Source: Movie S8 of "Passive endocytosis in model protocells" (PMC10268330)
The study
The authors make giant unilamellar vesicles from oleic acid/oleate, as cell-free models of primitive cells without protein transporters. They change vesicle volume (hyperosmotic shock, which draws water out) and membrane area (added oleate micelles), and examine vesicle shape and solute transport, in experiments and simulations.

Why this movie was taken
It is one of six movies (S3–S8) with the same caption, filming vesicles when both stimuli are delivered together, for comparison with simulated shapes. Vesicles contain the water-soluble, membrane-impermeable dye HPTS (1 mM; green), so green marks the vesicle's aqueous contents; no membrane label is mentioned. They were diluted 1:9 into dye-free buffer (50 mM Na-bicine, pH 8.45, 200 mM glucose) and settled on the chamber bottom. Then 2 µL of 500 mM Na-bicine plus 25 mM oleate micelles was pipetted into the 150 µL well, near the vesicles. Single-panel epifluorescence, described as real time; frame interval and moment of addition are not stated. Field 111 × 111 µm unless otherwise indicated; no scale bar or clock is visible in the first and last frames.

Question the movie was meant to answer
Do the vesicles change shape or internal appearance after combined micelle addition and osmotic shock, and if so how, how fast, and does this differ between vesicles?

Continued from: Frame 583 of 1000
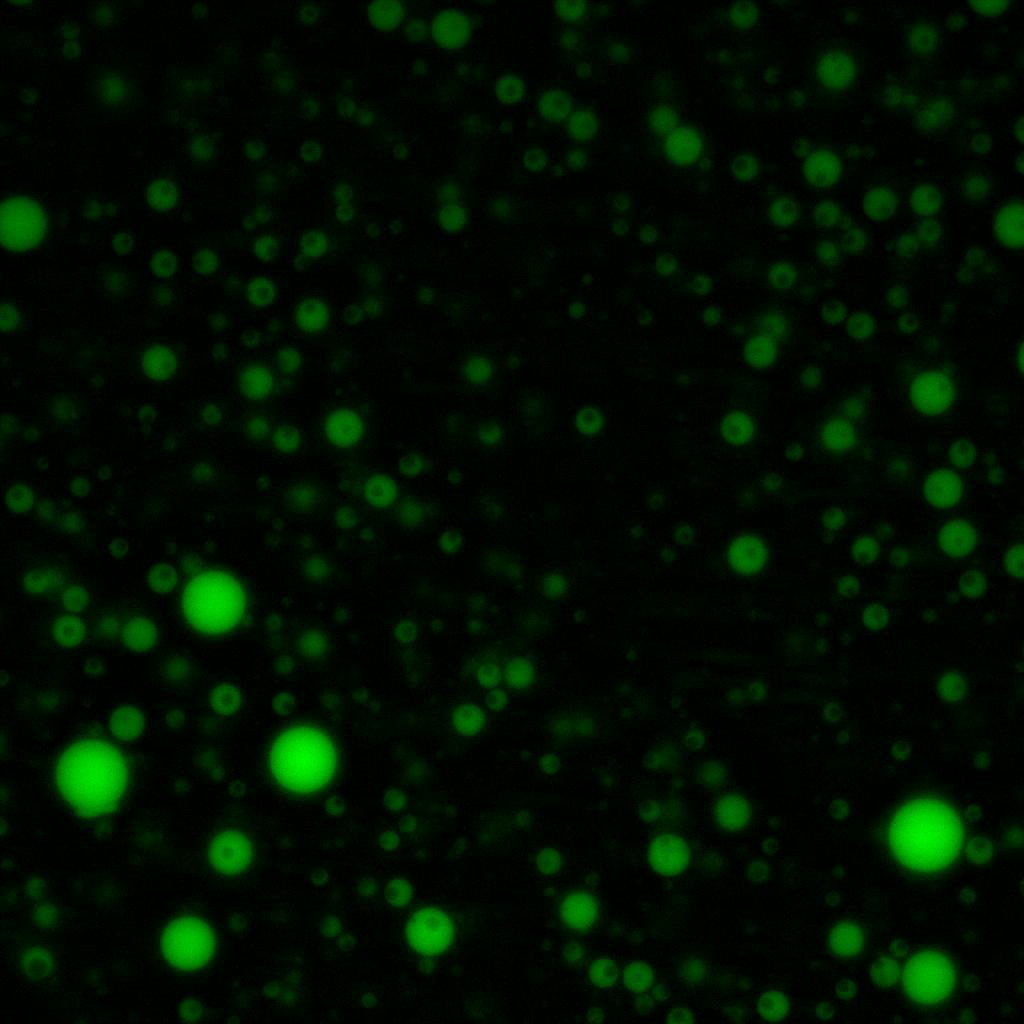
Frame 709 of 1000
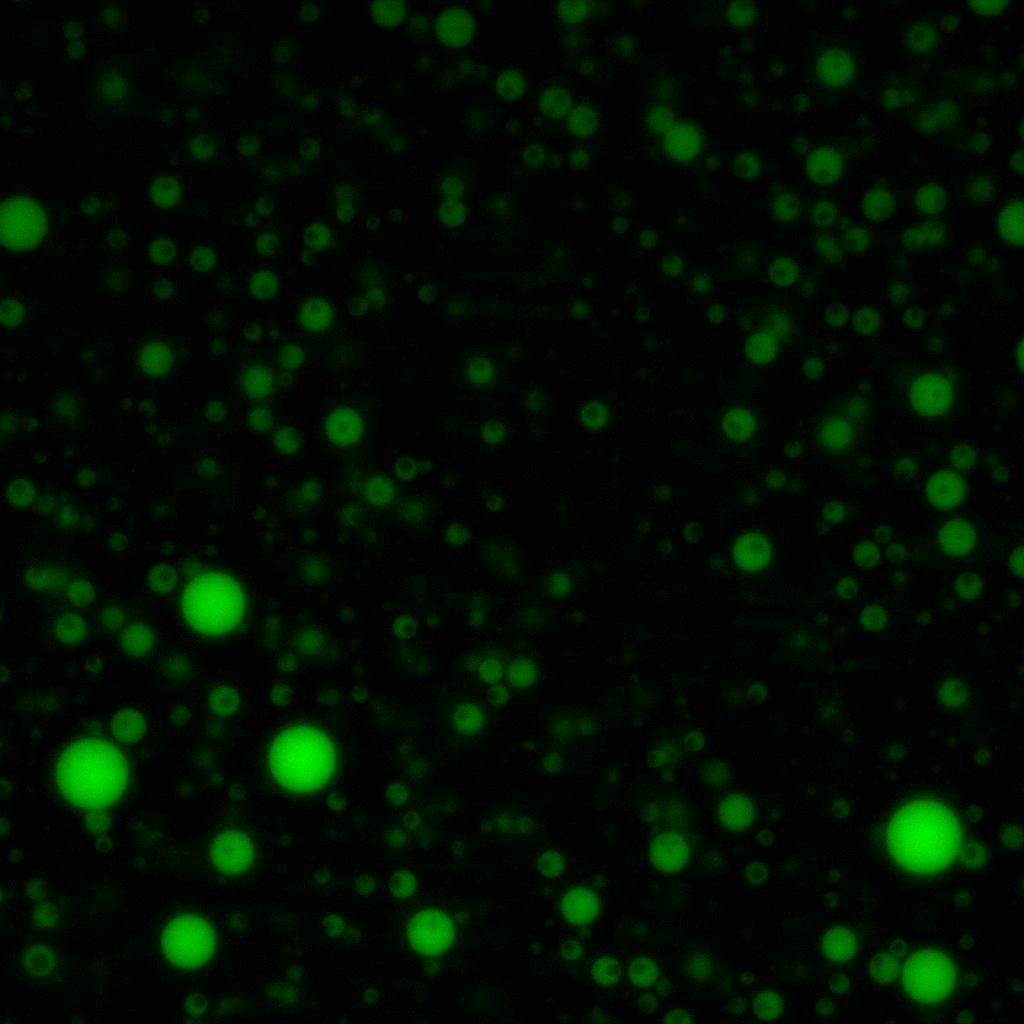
The vesicles stay on their shape plateau, and the one clear event is two neighbours moving apart. The cap under the lower-left giant slides out steadily and becomes a separate, dimmer vesicle about 2.7 µm across, barely touching a giant that is again round and unchanged in diameter. A small vesicle of nearly the same size and brightness sat there before the bulge appeared, so overlap or reversible adhesion explains it best. Completed fusion would have mixed their contents and is ruled out, and budding from the giant is unlikely, though a thin tether could go unseen.

Dim centres persist in most small and intermediate vesicles. The spot in the body near these giants stays slightly to one side, about a fifth to a quarter of the radius from the centre, without opening as a notch at the rim. That suits a sealed compartment in the lumen or a narrow-mouthed cup held at a tilt, and mildly disfavours a wide-open cup. A vesicle about 4 µm across left of centre shows a clearer dim centre, so slow folding or reorientation may continue. Surroundings remain dark, so HPTS is still retained in bulk.

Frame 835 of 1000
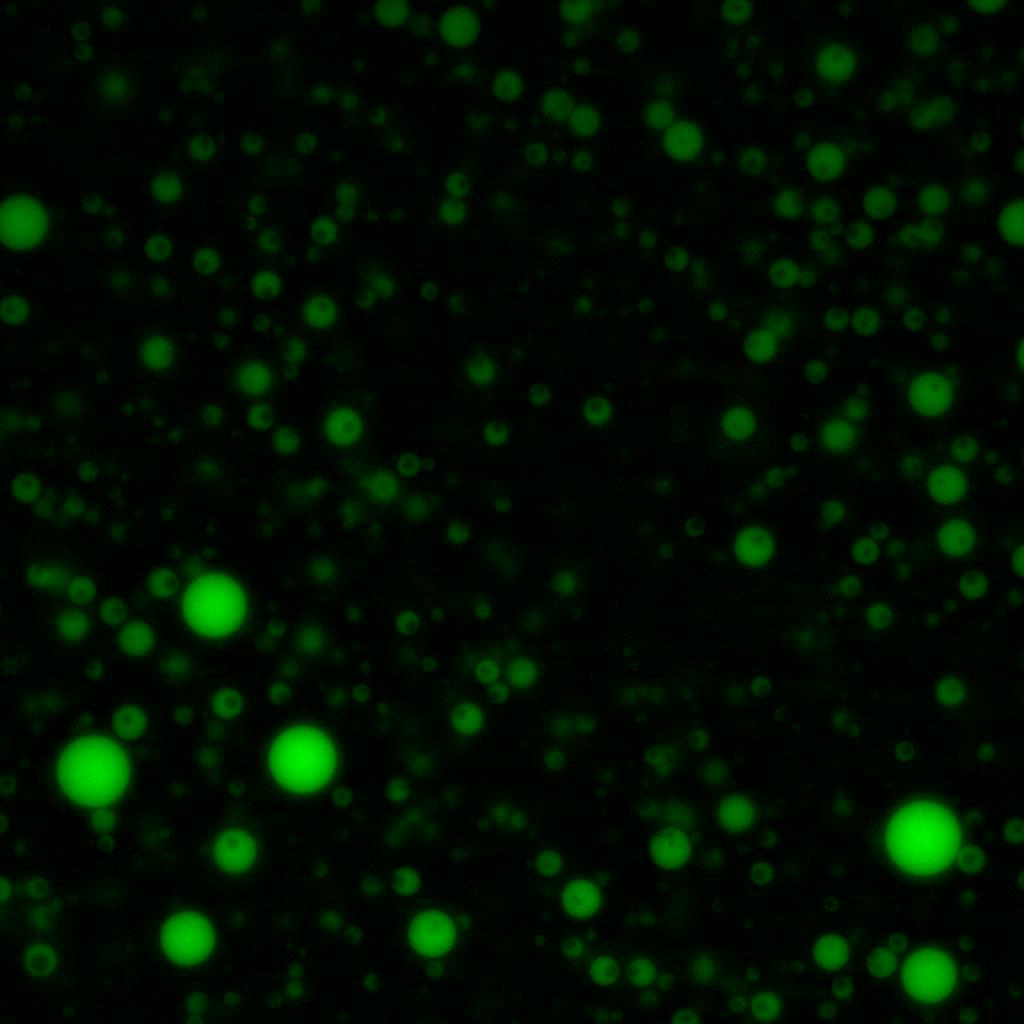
The protocells remain on their shape plateau: membrane area and volume appear nearly balanced, with no new wave of elongation, angular bodies or folding. Small and intermediate vesicles keep their diameters, and most keep a dim centre, so these shapes look stable on this timescale rather than relaxing back to filled spheres.

What still moves is inside them. In the body near the lower-left giants, the dim spot swings partway around the lumen early in this interval and then moves outward, from about a fifth to two fifths of the radius, without opening into an obvious notch. A sealed compartment drifting through the HPTS-filled lumen would do this, as would a narrow-mouthed cup tilting. Across the population, visible spots also sit farther from the middle than before. Their directions differ from vesicle to vesicle with at most a weak shared bias, so one common flow or tilt of the optics does not explain the trend. The spot's position alone still cannot prove sealing.

The dimmer neighbour stays almost touching its giant, probably held by weak adhesion or simply resting there. The giants remain round and filled, and dark surroundings show no bulk HPTS loss.

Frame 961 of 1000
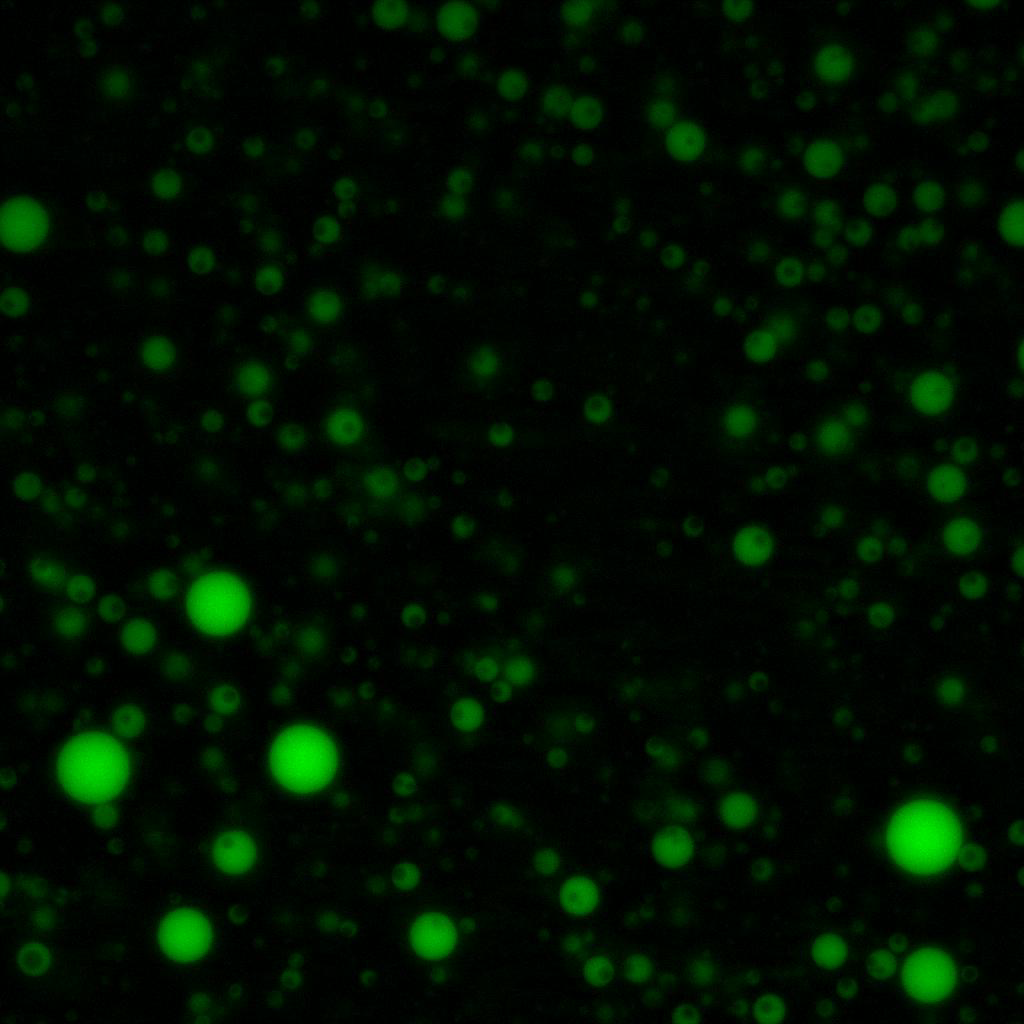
The protocells hold their plateau: small and intermediate vesicles stay round, most with dim centres, and no filled giant begins to fold. In the body near the lower-left giants, the spot moves farther outward along nearly the same direction, from about 0.4 to 0.5–0.6 of the radius, while the outline stays closed and round. This fits a sealed compartment moving toward the membrane or a narrow-mouthed cup rocking. In the large vesicle near the lower edge, by contrast, the dim spot fades until the lumen looks almost evenly filled. It fades in place rather than crossing to the rim, so its compartment may have left the focal plane, shrunk or reopened; the outline gives no sign of which.

The giants have not caught up during the plateau, so they cannot be merely slower. Once mixed, 2 µL in 150 µL should raise osmolarity by only a few percent, too little to shrink a diameter visibly. The small vesicles probably responded to a stronger local pulse, with added oleate keeping their excess area afterward. The dim neighbour still touches its giant, and dark surroundings show no bulk HPTS loss.

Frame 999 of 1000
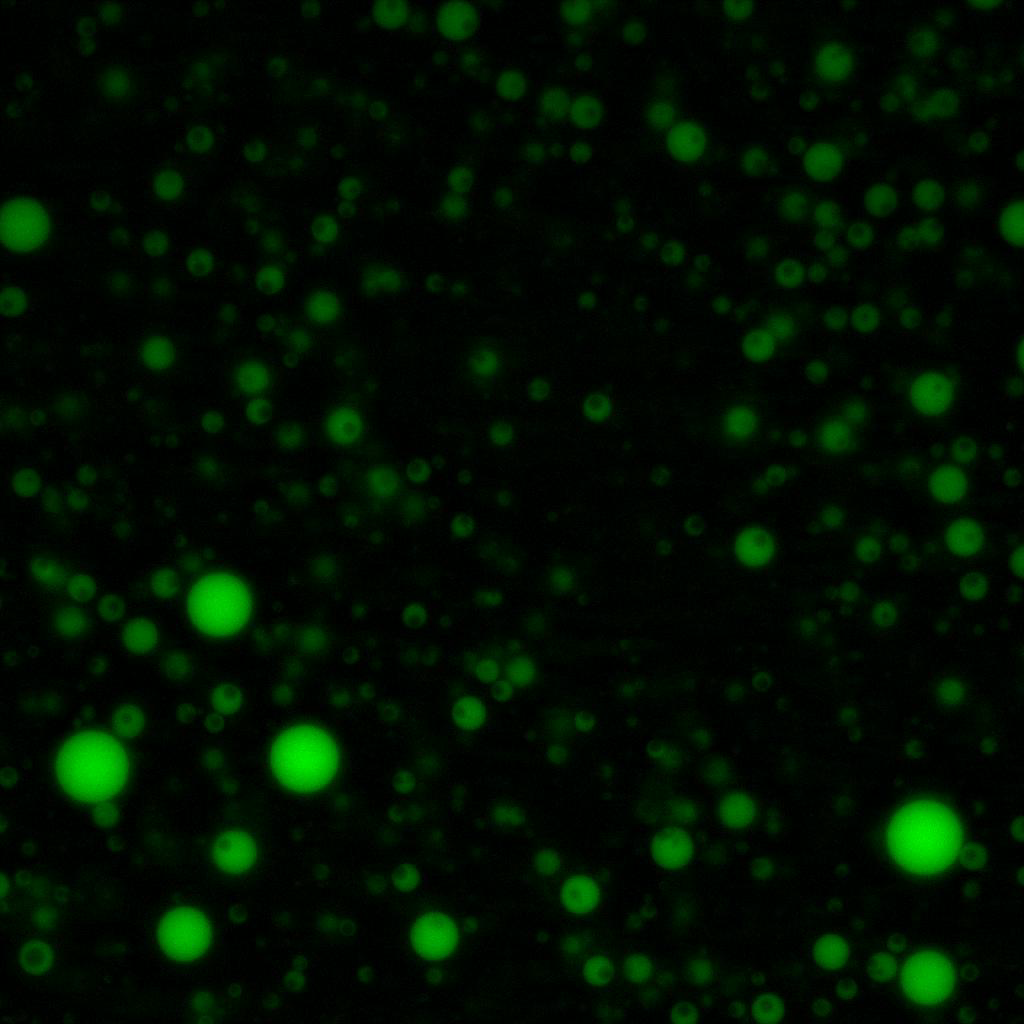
The protocells end on their plateau, with no new shape change in this last stretch. In the body near the lower-left giants, the dim spot stays close to one edge beneath a closed, round outline. A sealed compartment resting against the membrane would look like this, as would a fold still joined to the surface by a narrow neck, so sealing remains unproven. The spot's persistent dimness means little HPTS has filled that space, as expected if it holds outside buffer behind an HPTS-impermeable bilayer.

Over the movie, small and intermediate vesicles gradually passed through ovals, rods or angular forms to round bodies with dim centres, while the 7–8 µm giants kept their diameter and filled lumens. Added lipid probably prevents a return to filled spheres, and any sealed compartments would also lock away excess membrane. The dim neighbour still touches its giant without fusing, and the dark surroundings show no bulk HPTS release.

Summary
These protocells are oleic acid/oleate bilayers around HPTS-filled buffer. Their shape depends on how much membrane encloses how much volume. Hyperosmotic bicine should remove water while oleate micelles add lipid, leaving spare membrane. Times are frame numbers, because neither the interval nor the moment of addition is given. The whole population drifts at first and slows severalfold by about frame 200, which suggests the addition came shortly before the movie.

At frame 1 most resolvable vesicles are round and evenly filled, though a few of the smallest are already tubules or rings. By frames 41–141 more small ones become tubules, cups and rings. Vesicles 4–5 µm across follow by frames 213–331 as ovals, teardrops and pointed bodies, then round up with dim centres by about frame 457. One vesicle about 6.5 µm across turns angular, flattens and rounds up again between about frames 345 and 480, with no dim centre resolved. From about frame 583 the population holds a plateau. Dim spots move outward, and one small vesicle separates from a giant by frame 709. The 7–8 µm giants stay round and filled throughout, brightening by about 15–20% by frame 583 at nearly constant diameter, from slight water loss, pH or focus. Lumens remain bright, so HPTS is largely retained, although a slow leak diluted into the well could go unseen. Oleate probably loads the outer leaflet first, then flips inward, ending elongation and favouring inward folding.

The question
Yes: many vesicles change both shape and internal appearance. Evenly filled spheres pass through elongated, angular or cup-like forms and usually end as round bodies with a dim, HPTS-poor centre. Compare frames 1, 141 and 457; frames 709 and 999 show that this end state mostly persists. Small vesicles respond first, intermediate ones later, and the giants show no visible folding. Routes also differ between similar neighbours.

The movie answers this only partly. It clearly shows changes, their order and their variation. It cannot give speed in seconds, separate water loss from lipid uptake without single-stimulus controls, or establish whether the dim compartments are sealed. In the same study, confocal sections (Movie S2) show dye-poor compartments fully enclosed in similar vesicles, so sealing is plausible here.

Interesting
Response depends on size. Giants stay filled while small neighbours fold, so local exposure alone is a poor explanation. Movie S7 repeats the order: its largest vesicles, about 4–5 µm, turn angular last, then look almost filled with at most a faint spot. Bright, deep lumens can therefore hide compartments, as may happen in the 6.5 µm vesicle here. The giants never pass through an angular stage, so a pulse too brief for their volume fits them better. Confocal imaging with a membrane dye, under sustained and pulsed shocks, would test both.

Elongation is transient. This suggests temporary excess area in the outer leaflet, relieved by lipid flip-flop. I am moderately confident, since turning discs contribute. Alkali alone drives a prolate–oblate–stomatocyte–sphere series in decanoate vesicles (PMC9224789), so pH is a rival if the micelles are alkaline. Slower-flipping lipids should prolong elongation; micelles at matched pH, without shock, would isolate the lipid effect.

Dim spots move and can vanish. The spot in the 5 µm vesicle near the lower-left giants moves from the middle at about frame 380 to near one edge, while the spot in the large vesicle near the lower edge fades in place after frame 457 and is almost gone by about frame 860. Compartments may drift out of focus, rock or reopen; I cannot tell which. A second impermeable dye added outside, then washed away, would reveal trapped outside fluid, and z-stacks would show any necks.

